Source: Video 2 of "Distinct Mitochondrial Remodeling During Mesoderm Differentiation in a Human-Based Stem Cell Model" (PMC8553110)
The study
The authors differentiate human pluripotent stem cells through mesoderm towards cardiomyocytes in 96-well plates, using the GSK3 inhibitor CHIR99021 and then the WNT inhibitor IWP2, and examine mitochondria and metabolism at stages S1 (undifferentiated) to S5 (days 12-15).

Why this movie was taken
It is part of the basic characterisation of the cultures at S5, here from the induced pluripotent line Detroit-7 (from Detroit 551 cells). S5 cultures are a mix of cardiomyocytes and non-cardiomyocytes. The images appear to be unstained, greyscale transmitted light, with no fluorescent marker and no drug treatment mentioned for the movie. Single panel with black side borders. The first and last frames show different views, so the field may move or several clips may be joined. Exact day, frame interval, playback speed and scale are not given.

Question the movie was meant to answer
What do the living cultures look like at this stage, and is there any movement in them; if so, where and with what timing?

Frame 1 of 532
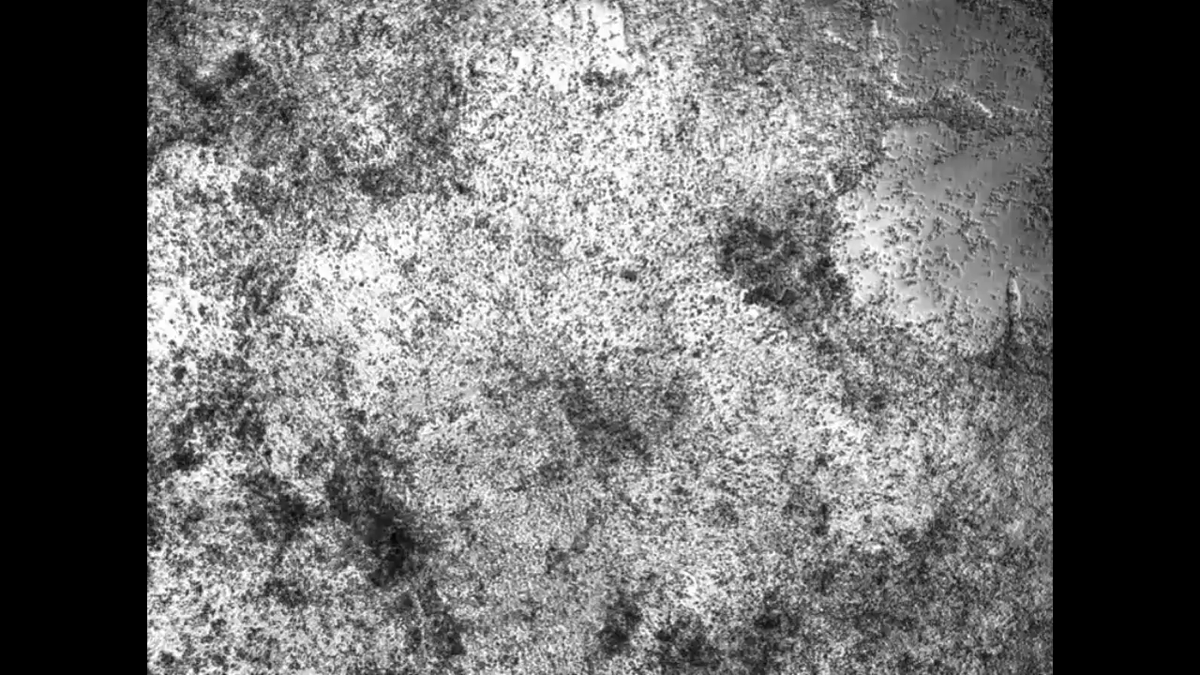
The culture is a crowded sheet of cells derived from human induced pluripotent stem cells, probably the Detroit-7 line, about two weeks after GSK3 inhibition pushed them into mesoderm and WNT inhibition steered part of that mesoderm toward heart muscle. Cardiomyocytes should share this sheet with non-cardiomyocytes, but without a marker their shapes alone do not separate them here. The cells have grown to confluence over most of the field and probably pile into several layers where dense patches block more light. Along one side the sheet ends at curved margins around nearly bare substrate, dotted with small rounded bodies that are probably loose or dead cells; the sheet may have pulled back there, or cells may have died or never filled in.

In cardiomyocytes generally, a spontaneous action potential admits calcium, the sarcoplasmic reticulum releases more, and sarcomeres shorten until calcium is pumped away. Gap junctions pass the excitation on, so coupled cells twitch together and tug passive neighbours. The movie tests whether this machinery works here: whether any region moves rhythmically, and whether regions share one beat or keep separate ones. A single frame cannot show beating, and the dense patches need not be the contractile ones.

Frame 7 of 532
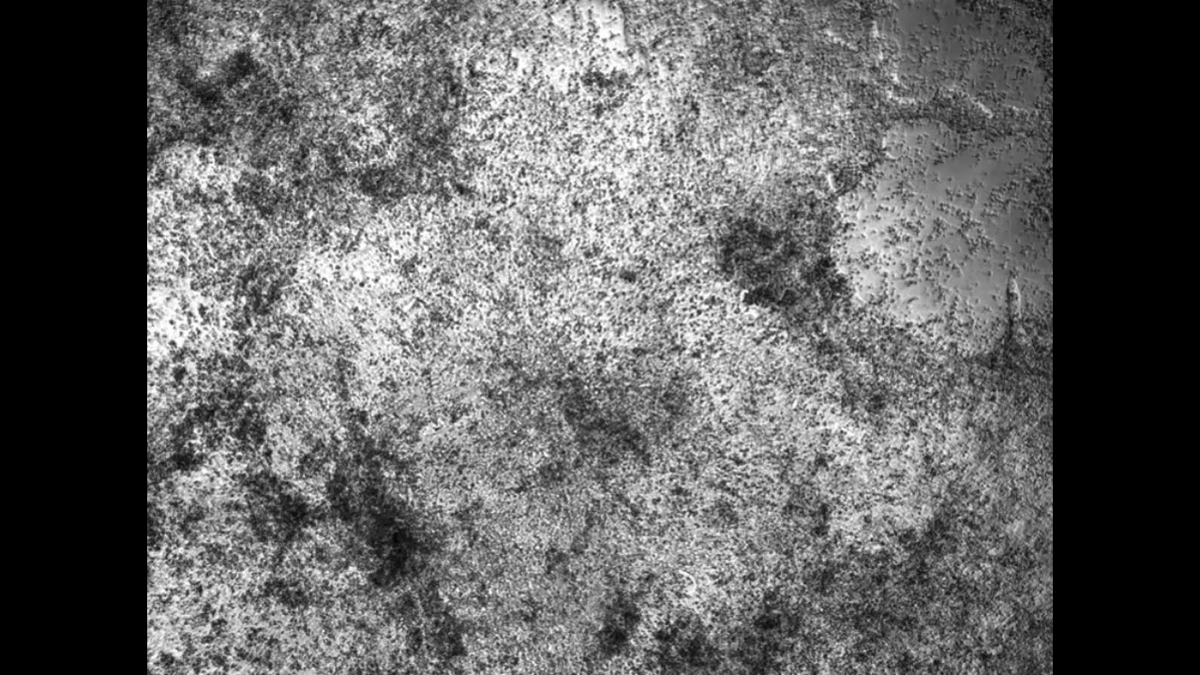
Part of the sheet has moved against the rest by the last frame, the first sign that some of its cells contract. In the central layer, tissue nearer the dense patches far from the gap and tissue around the darker central patch have shifted toward each other, each by only 0.1 to 0.15% of the width of the view. The loose bodies on the sparse substrate hardly move, so the plate itself did not shift. Shortening cardiomyocytes probably drew the strip between the two sides inward, though a release from an earlier pull could look the same in a single step.

The frames before this cannot be read as rest. They repeat one camera picture, so the recording shows only two moments of the culture here. The dimming at the same step covers cells and empty substrate alike and comes from exposure. Two moments show local displacement, as expected when sarcomeres shorten and tug their neighbours, but not yet whether it repeats.

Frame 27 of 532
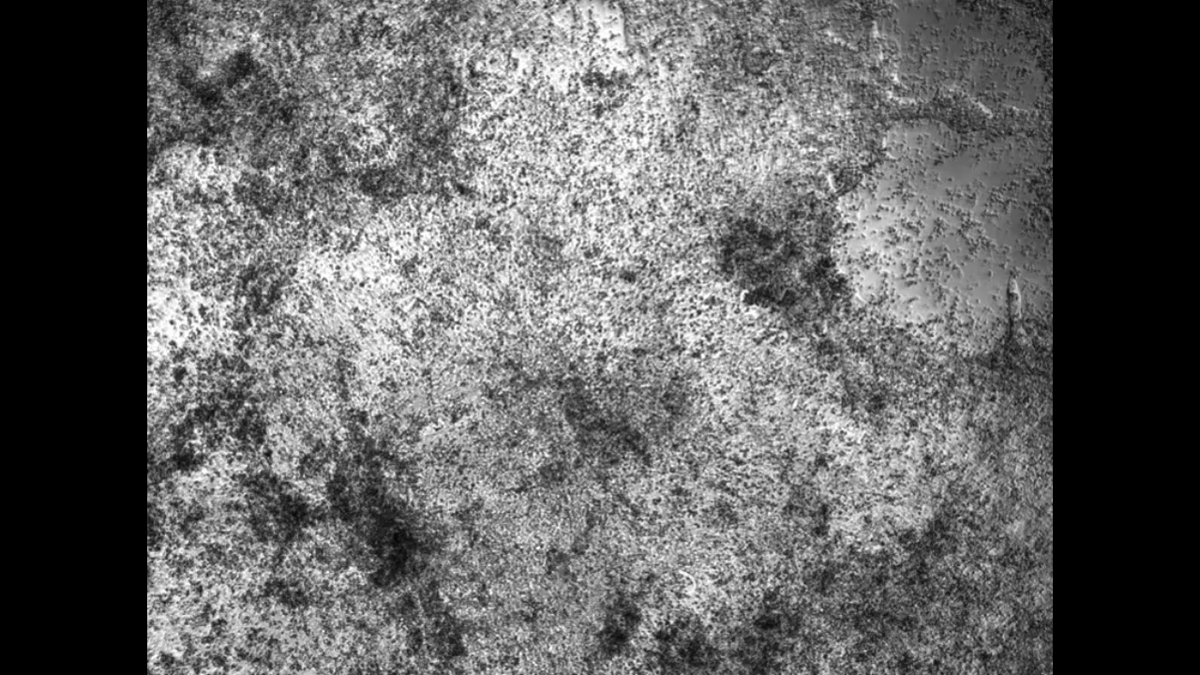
The sheet shows only a faint further local shift, just after the previous frame, in the same central strip that moved before. After that the picture stops being renewed, so the stillness up to this frame says almost nothing about the cells. The shift is well under 0.1% of the width of the view and the loose bodies beside it do not share it, which fits tissue settling or being pulled slightly at some point in a contraction.

Cardiomyocytes could contract and relax several times while a held picture is shown, so this stretch must not be counted as a pause between beats or as evidence of non-contractile cells. The fixed free edge is no better guide to crawling or retraction, because it too is mostly one repeated moment.

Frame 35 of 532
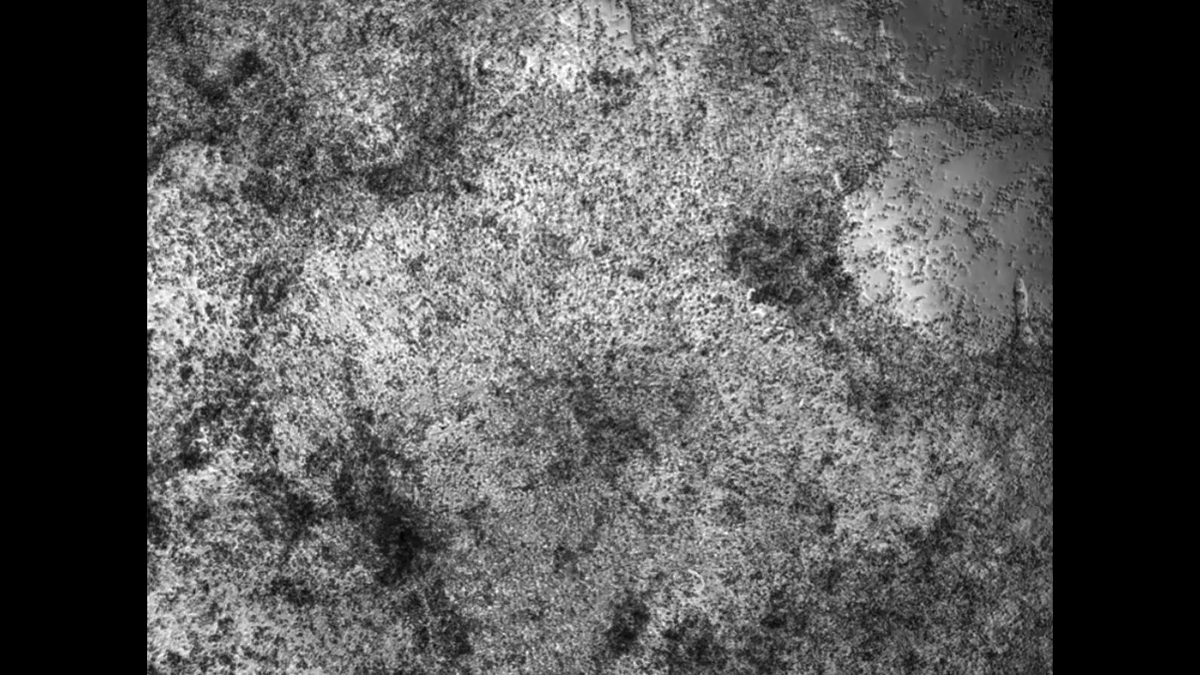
The sheet shows a clear local contraction at the end of this stretch. In the last camera picture, tissue around the darker central patch moves toward the gap side, by up to about 0.25% of the width of the view, and tissue near the gap moves slightly the other way. They meet in a strip between the central patch and the tissue bordering the gap. Cells on the far side of the central patch move away from it, probably released from an earlier pull. The loose bodies on the substrate stay put, so shortening cells rather than plate movement explain this.

A separate event came first. Just after the previous frame, the whole culture stepped sideways together by about 0.7% of the width of the view, loose bodies included, with a change of exposure and no return. That was the plate, the camera or a join in the recording. Cardiomyocytes pull tissue inward from opposite sides, as in the later movement; they do not carry the bare substrate along.

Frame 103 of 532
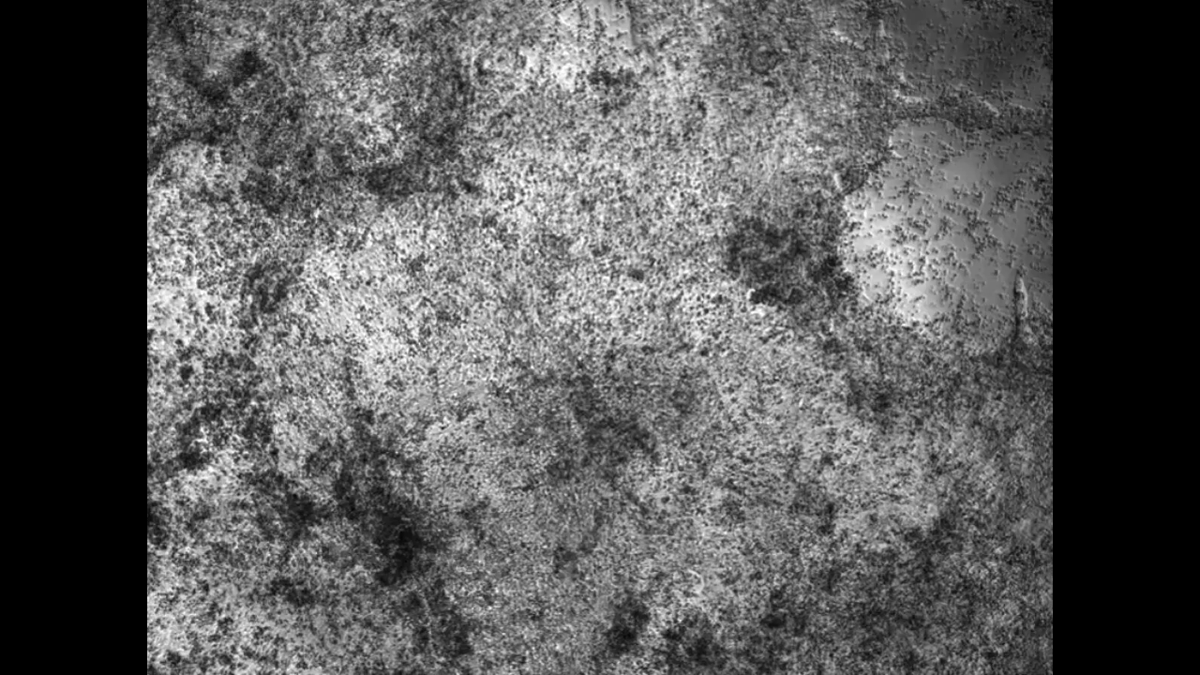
The sheet is beating. Small pulls recur in the same places about every 16 frames, which would be about 0.5 to 0.65 seconds, or roughly 100 beats a minute, if the file plays at 25 to 30 frames per second. Four beats or so pass in this stretch, while the loose bodies on the sparse substrate stay almost still. The central patch and the layer next to it move most, by only about 0.3% of the width of the view, which is why they look nearly static by eye.

The contraction travels. Tissue shortens first on the side away from the gap, then in the centre about one camera picture later, then closer to the gap. Each patch is drawn toward the oncoming contraction and then the other way as its next neighbours shorten. Gap junctions passing excitation from cell to cell would produce this order, although the movie records only the pull and not the electrical signal. New pictures arrive only every three to six frames, so each beat is sampled about four times and the shape of a twitch cannot be read.

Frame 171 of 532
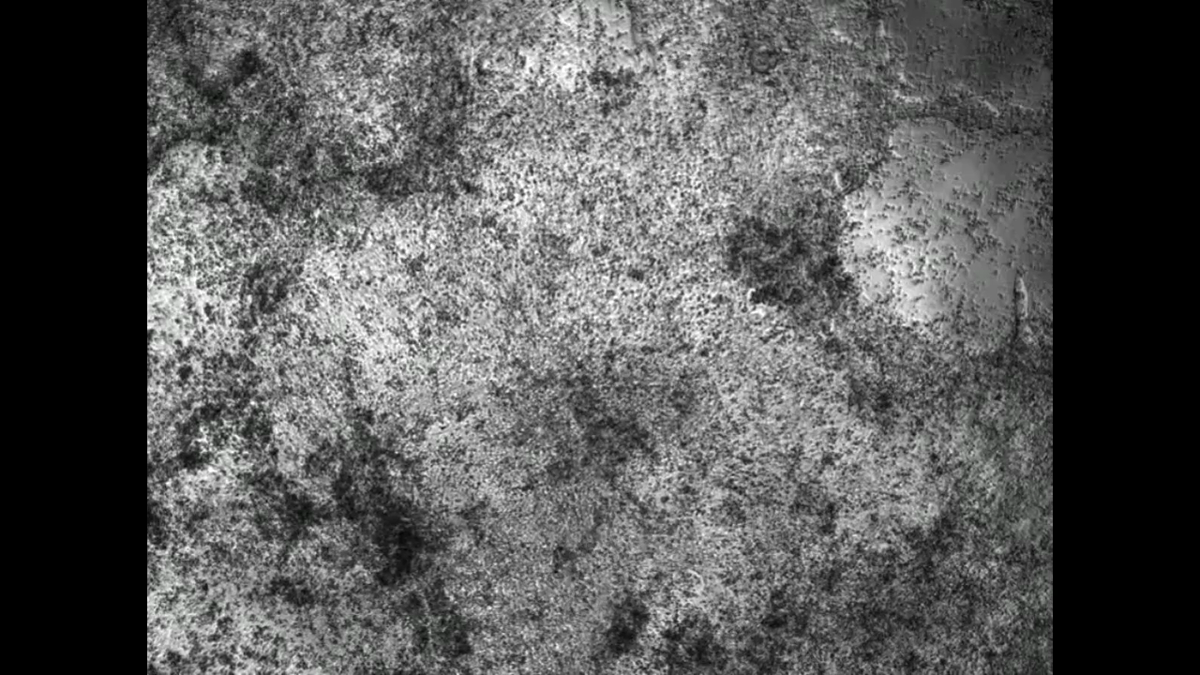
The sheet keeps beating at the same pace, with four further waves passing from the far side toward the gap about 16 frames apart. The far side shortens near frames 106, 122, 138 and 155, the central strip follows within three to six frames, and the tissue nearer the gap comes later again. A fifth wave is starting on the far side as the stretch ends. The dense mass beside the gap is tugged along less than the centre, and the free margin and loose bodies mark how little the plate itself moves.

The fixed order suggests one excitation shared across the sheet rather than unrelated patches pacing themselves. The delay is long: the wave takes nearly a whole beat interval to cross the view. Immature cardiomyocytes interrupted by non-cardiomyocytes would conduct slowly, which is a likely reason, but other routes of excitation outside the view are possible. The displacement stays small because crowded cells on stiff plastic are held by the surface and by each other.

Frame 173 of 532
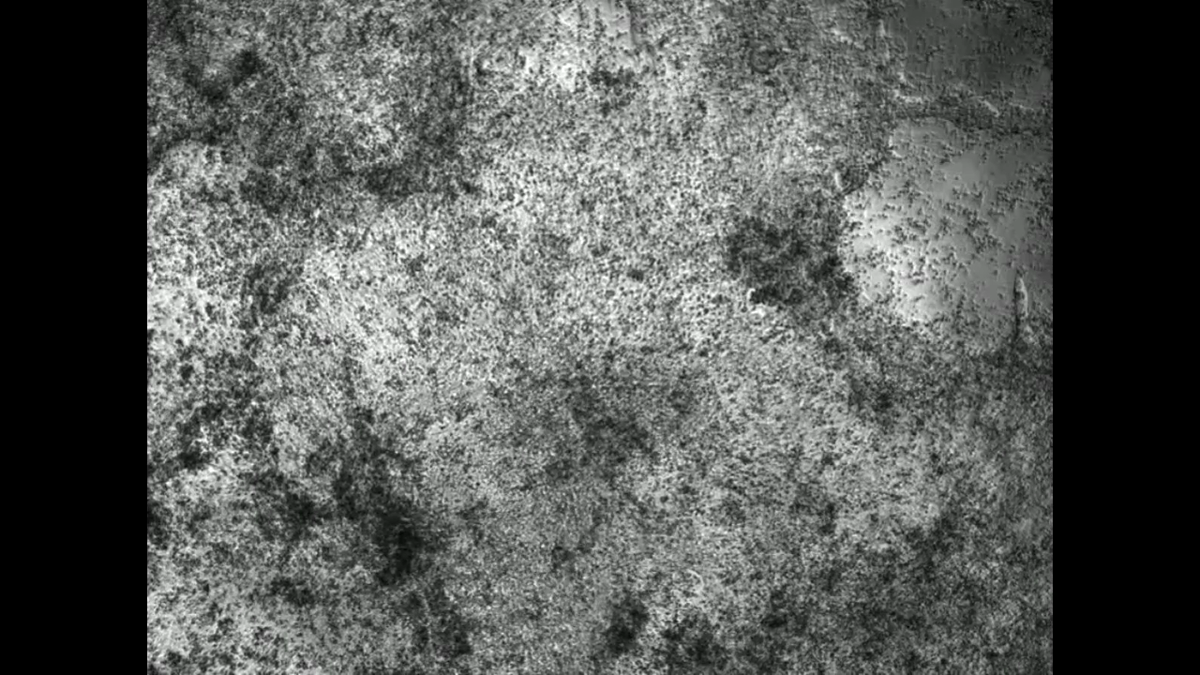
Between these frames the sheet takes one step of its beat. Tissue at the far side moves toward the centre by about 0.15% of the width of the view, and the strip beside the central patch moves the opposite way by a similar amount. The tissue between them is squeezed together, while the cells nearer the gap and the loose bodies barely move. This fits the moment when the contraction, having shortened the far side, passes into the region next to it: cells there pull on both neighbours while the far side is let go.

The change looks instantaneous because a new camera picture arrives here. It is the difference between two moments of a contraction, not a jerk lasting one frame, so the speed of shortening cannot be taken from it.

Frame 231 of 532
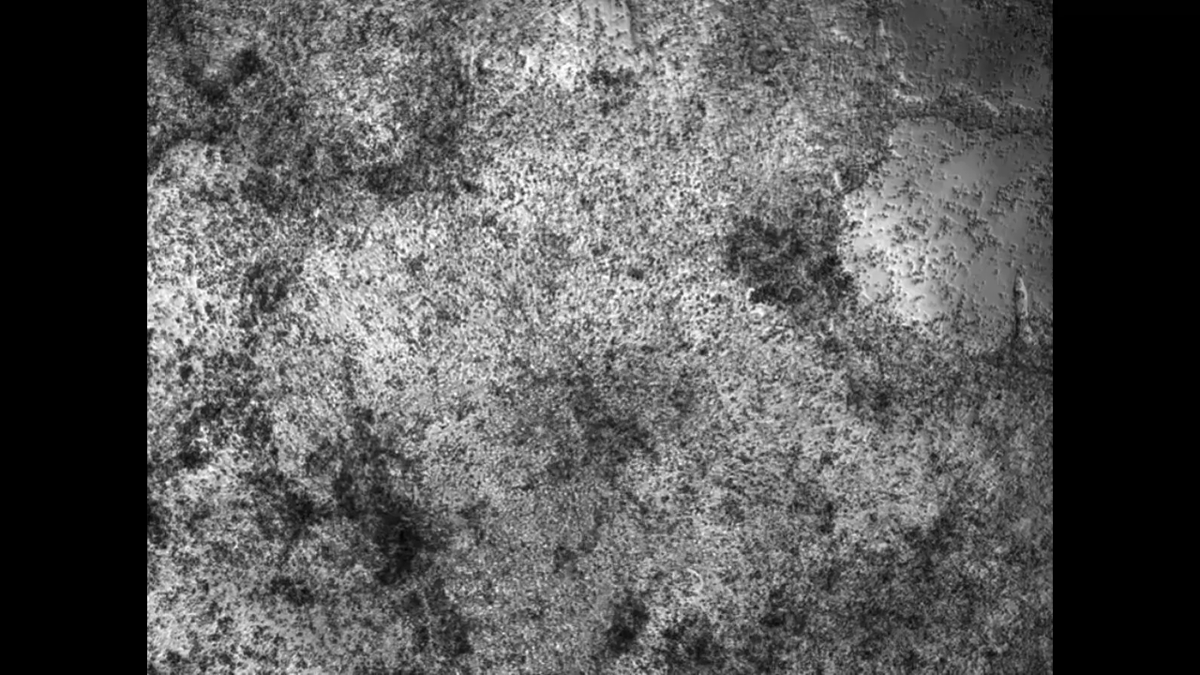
The contraction waves continue across the sheet with little change of rhythm. The central strip draws together near frames 191, 207 and 225, each time after the far side and before the tissue nearer the gap. The darker central patch and the layer next to it again move most, which confirms that the subtle changes there are real displacement. The loose bodies on bare substrate do not follow, so the rhythm comes from the tissue.

A beat this regular, with no stimulation mentioned, points to self-exciting cardiomyocytes: in such immature cells pacemaker currents and calcium cycling bring the membrane back to threshold after each twitch. Movement alone does not show which moving cells contract. Some are pulled one way and then the other, and part of this must be passive tugging of cells between contracting groups. In other work, human cardiomyocyte sheets on rigid glass or plastic also moved in complex, several-phase ways that disappeared when they were detached or put on soft gel [PMC9299844].

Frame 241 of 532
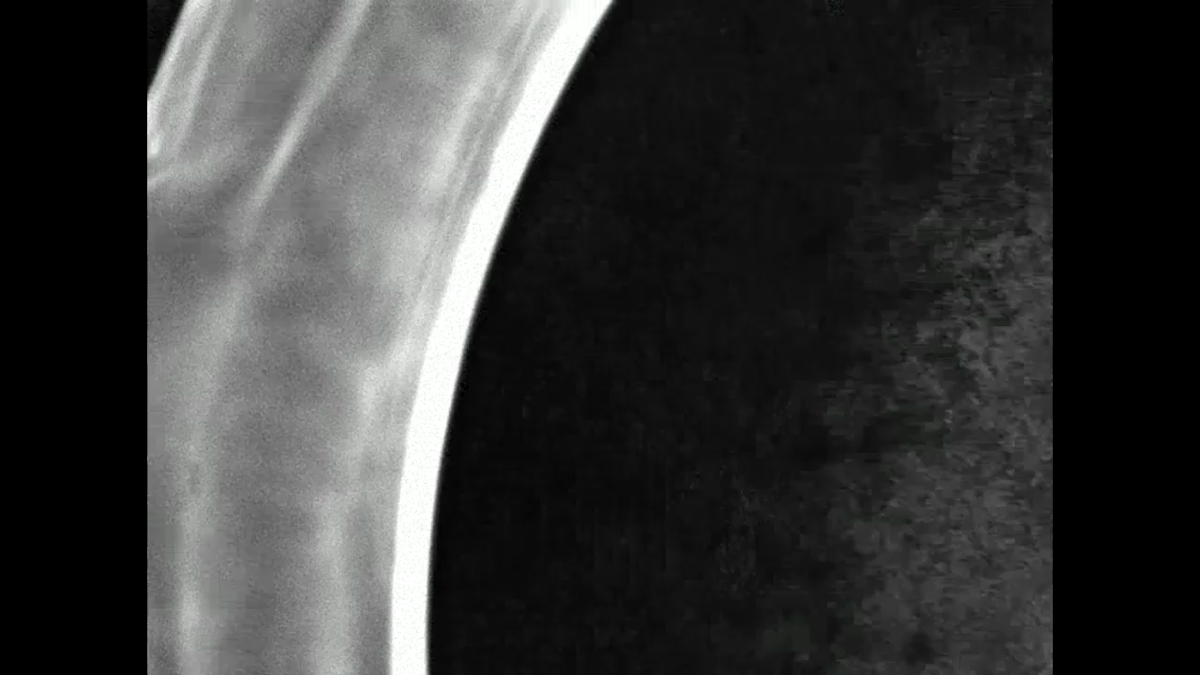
The cells themselves do nothing identifiable here; the view leaves the beating sheet and travels across the plastic wall of a well. The recording first reaches a well edge with cells lying inside it, then a wall curving the opposite way with another stretch of culture beyond. This is probably a move into a neighbouring well, though the far side of the same well is possible. The dark band beside the wall probably comes from light bent by the curved liquid surface, so it does not show that cells are missing there.

The record of the first field therefore ends with its contraction waves still running. If this is another well, its cardiomyocytes share no gap junctions with the earlier sheet and would set their own rhythm. In other work, cardiac differentiation often varies between wells and even within one, partly because local cell density alters the response to WNT manipulation, so the first field's beating does not predict what comes next.

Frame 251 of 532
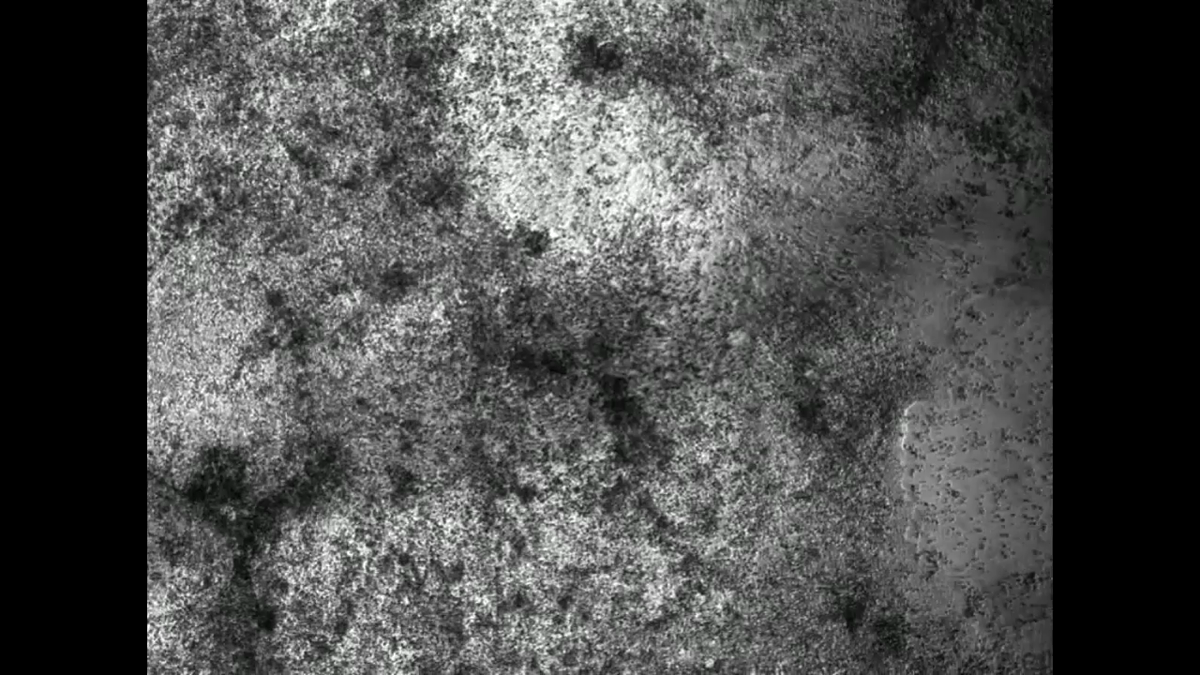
A new stretch of culture now fills the view, and its cells show no resolved beat in the first few frames. The change from well wall to cell sheet is abrupt, so this is a jump of stage or clip, and it is unclear which well these cells occupy. This sheet is crowded almost throughout, with dense, partly branching ridges where cells probably pile up or condense. Along one side it gives way to a smoother, sparse area dotted with small bodies, probably loose or dying cells.

Such ridges often form as differentiating cells pull together through their actomyosin and shared matrix, and beating cardiomyocytes can lie in or beside them, but density alone does not identify heart muscle. After the jump, the dark clusters and the margin keep their spacing while contrast rises across the whole field, which points to exposure or video coding rather than shortening. This stretch is too short to judge whether the cells here beat.

